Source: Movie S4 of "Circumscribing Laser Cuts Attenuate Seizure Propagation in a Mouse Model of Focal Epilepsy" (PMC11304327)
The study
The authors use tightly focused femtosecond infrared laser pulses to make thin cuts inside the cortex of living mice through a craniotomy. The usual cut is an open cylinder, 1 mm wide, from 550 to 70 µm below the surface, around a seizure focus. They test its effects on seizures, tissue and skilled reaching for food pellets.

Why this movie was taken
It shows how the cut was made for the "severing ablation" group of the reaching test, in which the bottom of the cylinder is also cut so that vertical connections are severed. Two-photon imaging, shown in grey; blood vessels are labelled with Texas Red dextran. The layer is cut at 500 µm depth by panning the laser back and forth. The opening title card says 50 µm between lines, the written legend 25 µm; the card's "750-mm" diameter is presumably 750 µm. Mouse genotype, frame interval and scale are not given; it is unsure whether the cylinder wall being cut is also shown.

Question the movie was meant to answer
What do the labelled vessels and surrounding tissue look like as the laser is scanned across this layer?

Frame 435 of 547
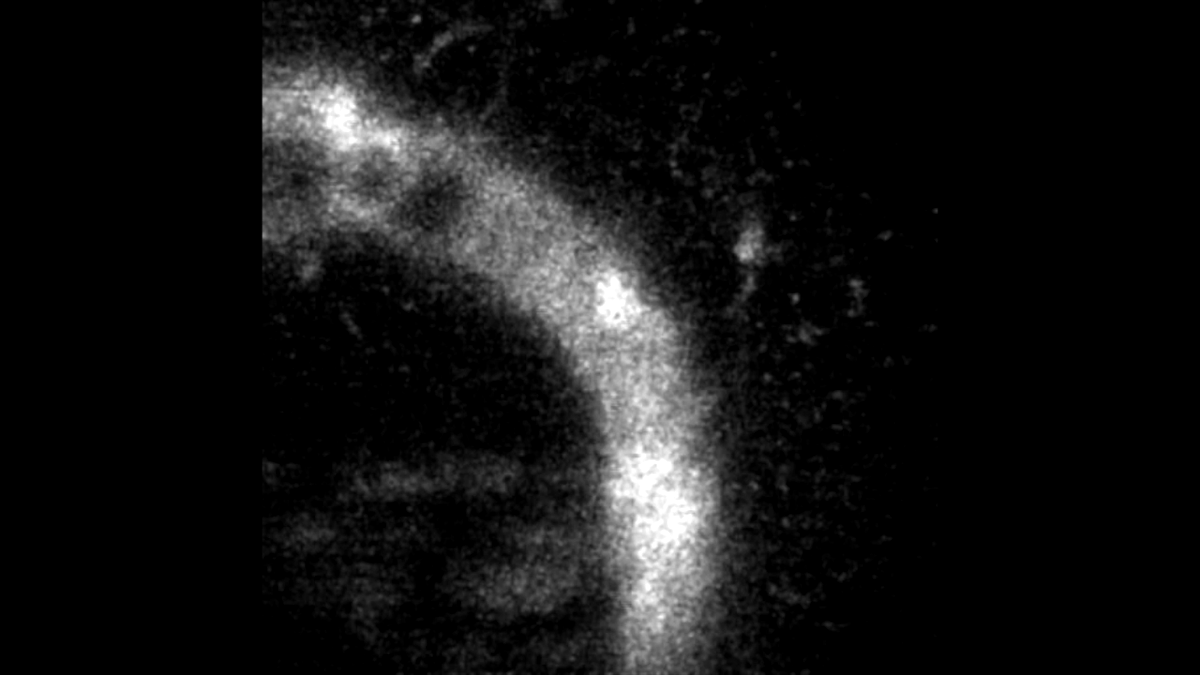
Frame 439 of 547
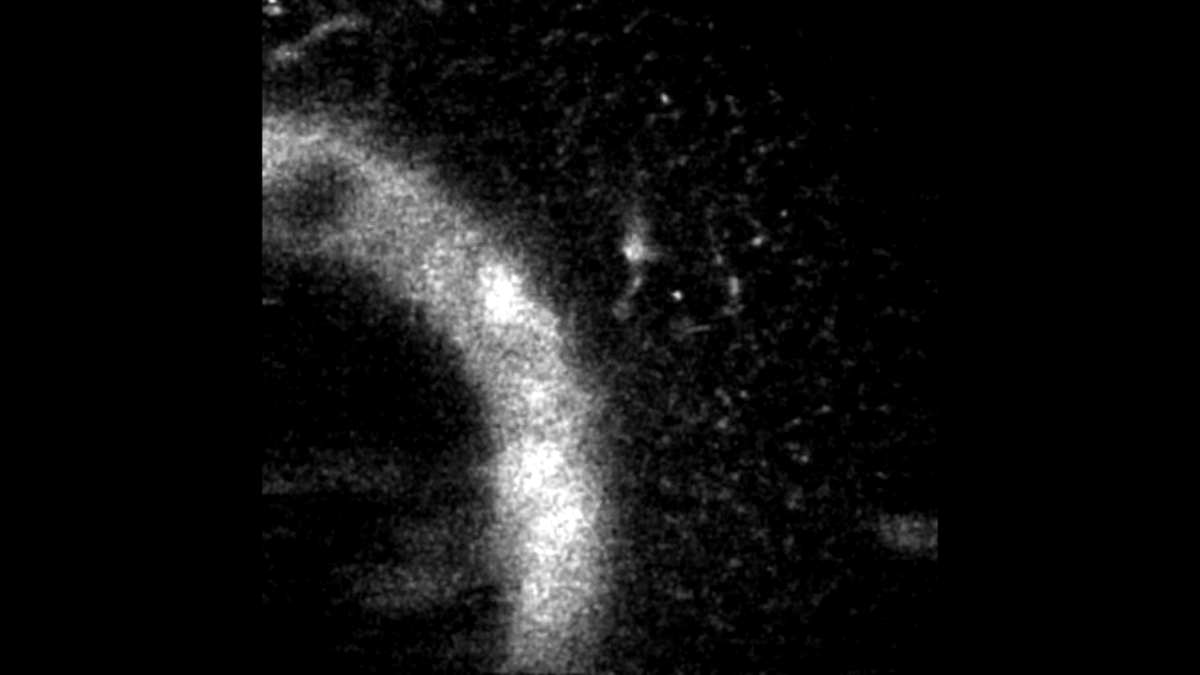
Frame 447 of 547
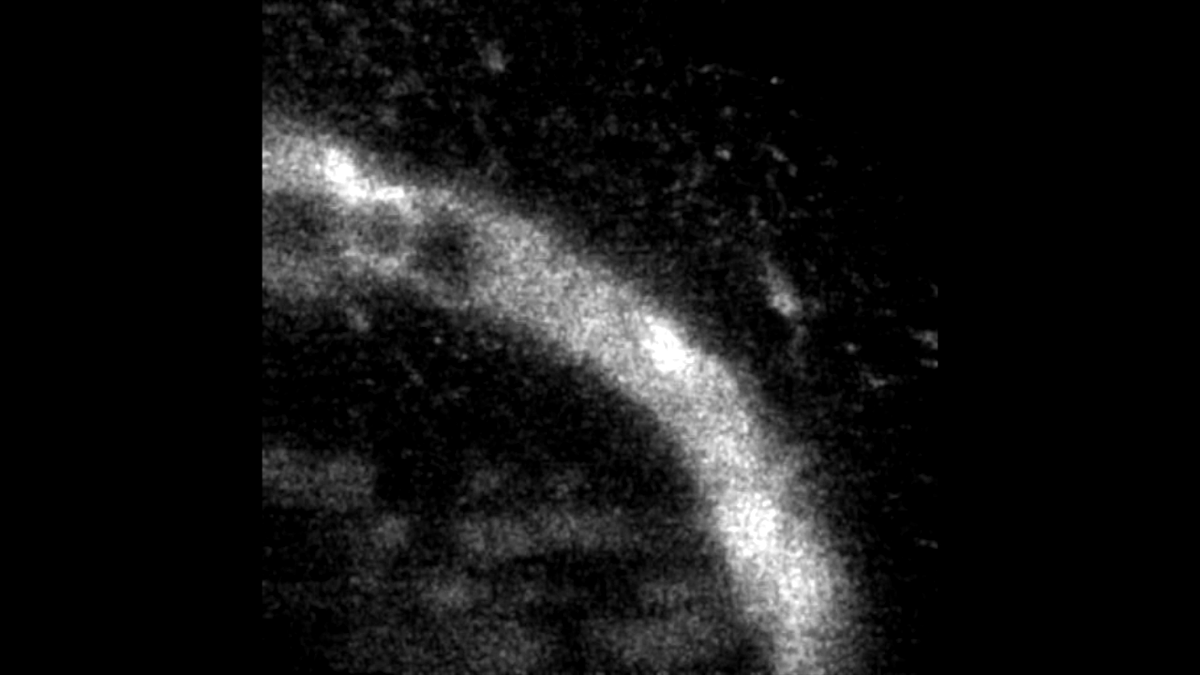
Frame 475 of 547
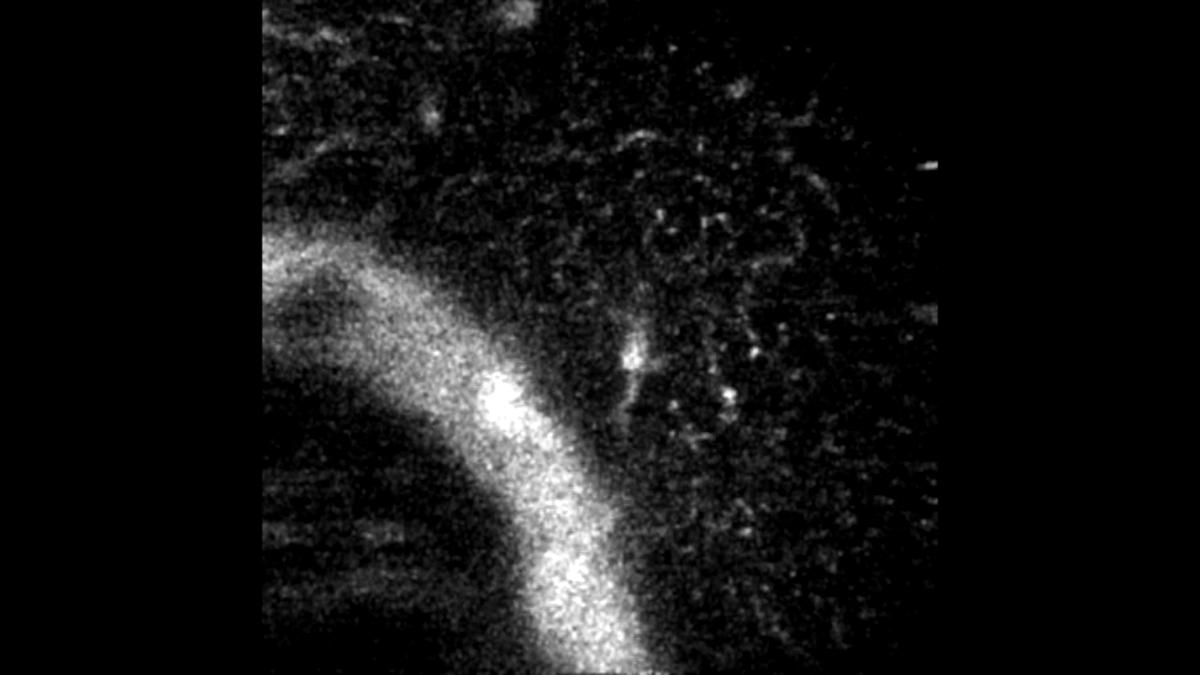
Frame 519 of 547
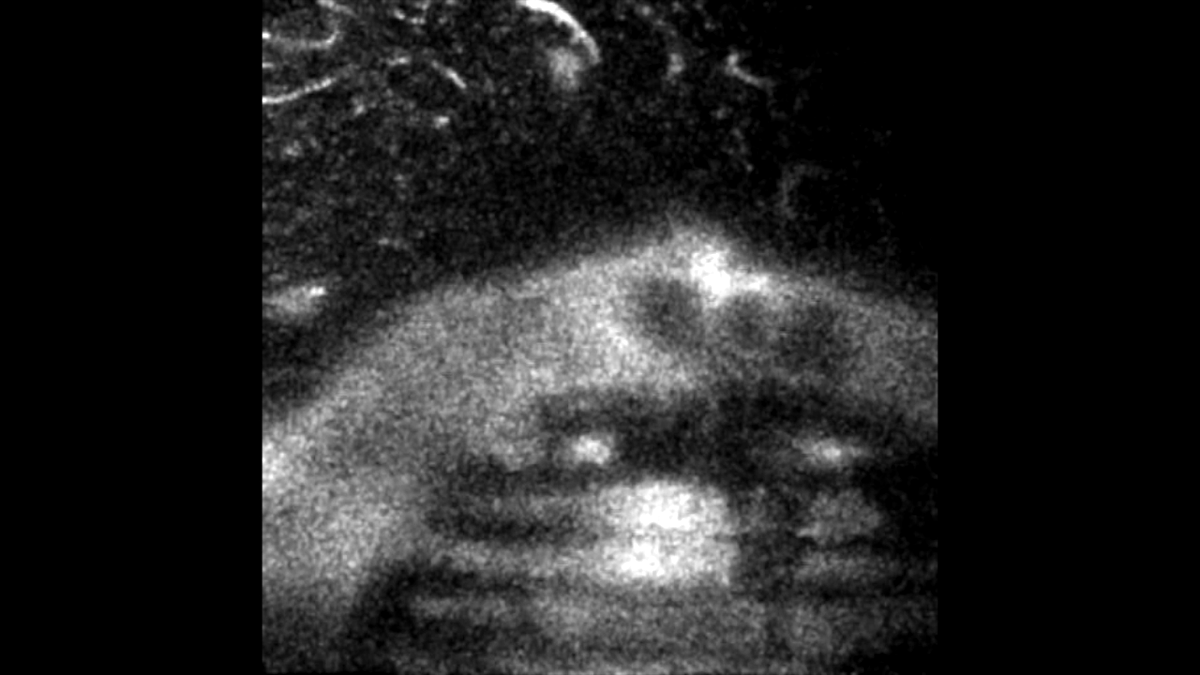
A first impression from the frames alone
The severed floor looks like a comb of dyed tracks separated by undyed strips, so bridges of uncut tissue may remain. Frames 519-547 show parallel dye streaks with distinct dark strips between them, and the strips stay dark while the view is at rest and the tracks fill. Two-photon plasma dye marks opened tissue, so the strips could be neuropil the focus never disrupted. If so, the cut is a grating and some vertical axons or apical dendrites could survive. That bears directly on what the severing group tests. Undyed does not prove uncut: the strips may be damaged but vessel-poor, compressed, or hold gas that excludes dye.

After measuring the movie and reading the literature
Laser-cut floor shows stripes about fifty micrometres apart
In the one movie of the cut meant to sever the floor of a cortical plug, the laser lines lie roughly 51 µm apart, not the 25 µm in the Methods, and many are separated by dimmer strips; the movie cannot show whether any nerve fibre survived in them.

The decisive tests come first: no labelled neurites, z-stack, floor histology or electrical test is available, so whether bridges of living tissue remain cannot be answered here. What follows concerns one movie of one animal.

The severing group is meant to lose its vertical connections through a fully cut floor at 500 µm. At the final rest, five dye tracks lie 53-58 px apart. Fifteen line passes were registered, and none of the 14 steps between them is near 25 µm. Movie S3's nominal 300 µm cuts calibrate the field, if magnification is equal, and give 51-52 µm. A check needing no scale gives circle diameter over step of 15.3 (14.5-16.2 with the imperfect path), against 15 for the title card's 750/50 and 30 or 40 for 25 µm lines. This recording follows its title card, not the supplement's plan.

The bright bands appear to be the laser lines: in 6 of 13 passes they recur at rows that fit the cutting position, read by eye to about 10 px. The row being cut is still dark, and plasma arrives one or two lines later. Dye is therefore a delayed marker.

The first reader overstated the darkness. Strips hold a third to a half of track signal; at half height above uncut background 4 of 10 track measurements merge with neighbours, and the rest are about 30-51 µm wide; strips almost vanish in a partly saturated block. Six of 8 strip boxes were flat at rest, 2 rose, and only 3 of 6 track boxes rose. A periodicity test was not clean: a pre-cut field gave 0.178, as much as one cut frame at 0.181. Conversely, haze does not prove cutting: the intended tissue gap in one S2 frame has about a quarter of the wall signal.

Best explanation: lines about 51 µm apart with a dyed width of similar order leave dimmer, perhaps less disrupted strips. The main rival is that strips are equally damaged but compressed or not yet filled; the paper's 55 µm mean width would just close the gaps. I rank damaged strips slightly above surviving ones.

The paper measures completeness for cylinder walls only and calls the floor fully ablated. Severing mice did as badly as stroke mice and their plug was scar at one month, so substantial injury is likely whatever remained at first. Figs 6 and 8 were viewed; supplementary images could not be. Bridges left by planar laser cuts are known from corneal surgery (search excerpt). What is left is a measured protocol discrepancy and a testable caution: count labelled apical dendrites or axons crossing floors cut at 25 and 50 µm.

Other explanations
1) Strips are also disrupted but compressed, swollen or not yet filled: about 45% as the state of the strips, compatible with coarse spacing. For: late dye entry; strips hold 0.31-0.57 of track signal; merging in 4 of 10 measurements; 2 of 8 strip boxes still filling. Against: 6 of 8 strip boxes flat over 8 images.
2) Bright bands are uncut tissue and dark bands gas-filled cuts: about 5%. Against: bright rows fit the cutting row, known only by eye to about 10 px.
3) Scan-line or motion artefact: about 3%. Against: persists with the stage at rest and follows the tissue across passes.
4) Shadow from overlying vessels or gas: probably the vertical column; about 5% for the horizontal stripes.
5) Intermediate lines edited out, true spacing 25 µm: about 5%. Against: tracks left in tissue are themselves 53-58 px apart.
6) Imaging plane offset from the cut plane, so strips are cut just above or below: about 10%, not testable in one plane.
(1 and 6 concern the state of strips and overlap with the main explanation.)

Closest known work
PMC11304327 is the only paper opened and the nearest: same movie; reports gaps in cylinder walls, mean width 55 µm, and asserts a full floor. Left as new: the spacing measured from the movie and the floor stripes.
Search excerpts only, not opened: PMC12194678 (corneal femtosecond planar cuts scored for adhesions and bridges: same kind of problem, other tissue); PMC4049624 (separability of a planar corneal cut); PMC5838985 (line separation as a corneal flap parameter); PMC3544911 and PMC4893707 (parallel X-ray cortical transections, different method). Nguyen 2011 and Nagappan 2018, cited for cut widths, were not found and not read, so a prior report of between-line bridges in cortex cannot be ruled out.

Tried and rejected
Stage tracking in S1 for scale failed (unreliable correlations); S3 wall separation used instead. First mosaic crashed, rebuilt in a check. Registration: 83% of links agree within 8 px; seven images are weakly linked, several at turns, and the circle does not close. The periodicity test was dropped as primary evidence because pre-cut and outer controls were not clean. Capillaries inside strips could not be judged at this width. No call budget remains for further tests.

